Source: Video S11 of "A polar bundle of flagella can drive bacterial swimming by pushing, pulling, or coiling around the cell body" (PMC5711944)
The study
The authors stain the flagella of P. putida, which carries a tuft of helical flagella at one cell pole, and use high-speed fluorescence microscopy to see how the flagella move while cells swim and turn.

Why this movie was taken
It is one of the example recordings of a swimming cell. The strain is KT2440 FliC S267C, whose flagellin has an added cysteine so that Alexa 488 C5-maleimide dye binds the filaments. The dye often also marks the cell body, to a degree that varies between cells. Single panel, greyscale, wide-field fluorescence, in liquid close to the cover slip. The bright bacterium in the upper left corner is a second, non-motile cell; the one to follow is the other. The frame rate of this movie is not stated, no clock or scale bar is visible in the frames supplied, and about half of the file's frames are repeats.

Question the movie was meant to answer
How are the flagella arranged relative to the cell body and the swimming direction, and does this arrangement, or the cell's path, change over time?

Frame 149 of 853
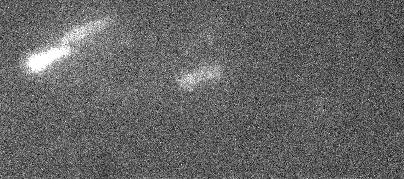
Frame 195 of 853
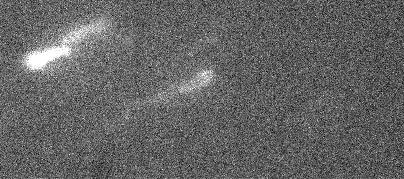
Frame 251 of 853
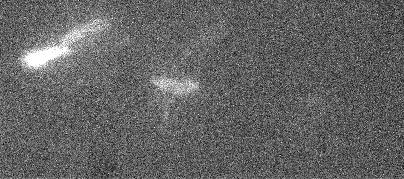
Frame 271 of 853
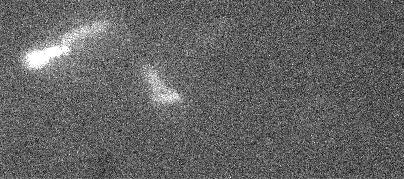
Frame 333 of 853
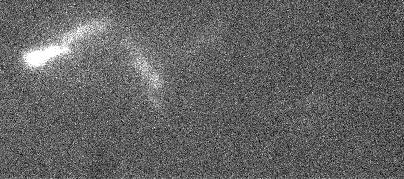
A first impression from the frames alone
An extended pulling tuft folds directly back around the body, with no visible pushing phase or reversal between. At frame 244 the tuft still points ahead. At 251 it hangs nearly at right angles from just behind the leading pole. By 268-271 no streak remains ahead, the body is brighter, and material shows at the free pole. The same pole leads throughout, so this is a pull-to-wrap transition. The background does not predict this order. Clockwise rotation is reported for both pulled and wrapped tufts (literature cited in the notes), so a buckling instability under unchanged rotation is possible. A brief unseen motor pause or switch is not excluded.

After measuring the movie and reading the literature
A pulling flagellar tuft folds back and wraps
A bacterium being pulled by its flagella bends them back at the base and wraps them around its body, with no pushing step in between, as the source paper already describes; in two of two freely swimming cells forward motion nearly stopped just before, which the paper's text does not mention.

A P. putida cell swims left with its flagellar tuft ahead of it, as a puller. The first reader saw the tuft swing back and wrap around the body with no pushing step. Frame by frame this is what happens: the tuft points ahead to file frame 243, shortens at 245-247, hangs at right angles from just behind the leading pole at 249-251, and is gone by 257. The body is then about a third brighter, banded, with a tail at the other pole. The same pole leads; the true reversal comes much later. The direct fold is seen in 3 of 3 events examined from the extended state: this one, the free cell of S9 and the stuck cell of S10.

What is not shown comes first. The rotation sense after the fold could not be read, because the wrapped body hardly wobbles. A stop shorter than about 20 ms around the fold is not excluded, and neither torque nor load was measured.

Before the fold the evidence is better. The counter-rotating body wobbles, and this serves as a clock. It ticks every 16-20 file frames without a gap to frame 237. The phase between its angle and the brightness difference of its ends stays between -75 and -81 degrees to frame 243, and is about +138 degrees in the later pushing phase, where the sense must be opposite. The measure depends on focus, so this is supportive rather than decisive, and it is one cell.

The reader missed that the cell had nearly stopped: 1.17 px per frame early, 0.07 over frames 184-242, about 29 to 2 um/s on an inferred scale. The S9 cell also stalls, at 4.4 um/s for about 90 ms. That is 2 of 2 free cells. Against reading this as a load-triggered buckle: S9's bundle loosens slightly near its base, as in a pause; whether it keeps turning could not be settled; contact with the glass would look the same; and no numerical control from non-wrapping pullers was obtained.

The paper already reports the transition: a text section, Figs. 3, 5 and S2, and the S11 caption, which names this event; it also states that the rotation sense does not change. Its text does not mention a stall. Simulation and stator mutants support a torque-driven buckle. In H. suis a stop before wrapping is described, with the bundle itself halting. The finding is real, correctly read and already in print; only the stall with continued turning is left over, and it is thin.

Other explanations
1. Brief motor pause or switch at the fold (about 17%). For: both free cells had nearly stopped (this movie; S9 at 4.4 um/s over frames 47-55); S9's bundle widens near the base from about 6.4-6.8 to 7.5-8.0 px, and the paper links pauses to bundle loosening; H. suis bundles stop before wrapping. Against: fixed-phase wobble to 243 here; S9's bundle pattern changes between frames in the stall as much as while swimming (lag-1 correlation 0.34 vs 0.37). That S9 test is weak: its frozen reference (0.91) is a brighter cell in another movie.
2. Tuft or body caught on the glass or near the non-motile neighbour, raising load (about 30%, as trigger; compatible with the main explanation). For: no travel while rotation persists. Against: no contact resolved; S9 stalls with no neighbour in view.
3. Projection or defocus (under 3%). Against: perpendicular intermediate, brighter body, tail at far pole, later visible unwrapping, same sequence in S9 and S10.
4. A missed push (about 2%). Against: no backward travel; continuous shapes at every second file frame.

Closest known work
Nearest: PMC5711944 (opened; source): same event and interpretation. Left over: forward motion nearly stops before the fold (2 of 2 free cells) while rotation continues (1 cell).
PMC6158295 (opened): H. suis; bundle slows and stops and the cell stops translating before wrapping, then body rotation reverses. Same stall; here rotation continues. So the stall itself is not new as a kind.
PMC9021275 (opened): simulation; above a critical clockwise torque the pulling flagellum buckles and wraps. Same mechanism, no experiment.
PMC9765564 (opened): P. putida lacking MotAB does not wrap in low viscosity; taken to support torque-triggered wrapping.
PMC9374775 (opened): correction of the Fig. 2 scale bar only.
Kuhn et al. 2017 (S. putrefaciens): not opened, known as cited in the above.

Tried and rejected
Repeated frames, lamp fade and drift as causes. Tilt as cause of the slowdown (length nearly constant). Rotation sense in the wrapped phase: unreadable. Automatic speeds in S2 and S8: tracker jumped between objects, so there is no numerical control for stalls in pullers that do not wrap. Frozen-versus-turning test of the S9 bundle: consistent with turning but inconclusive.

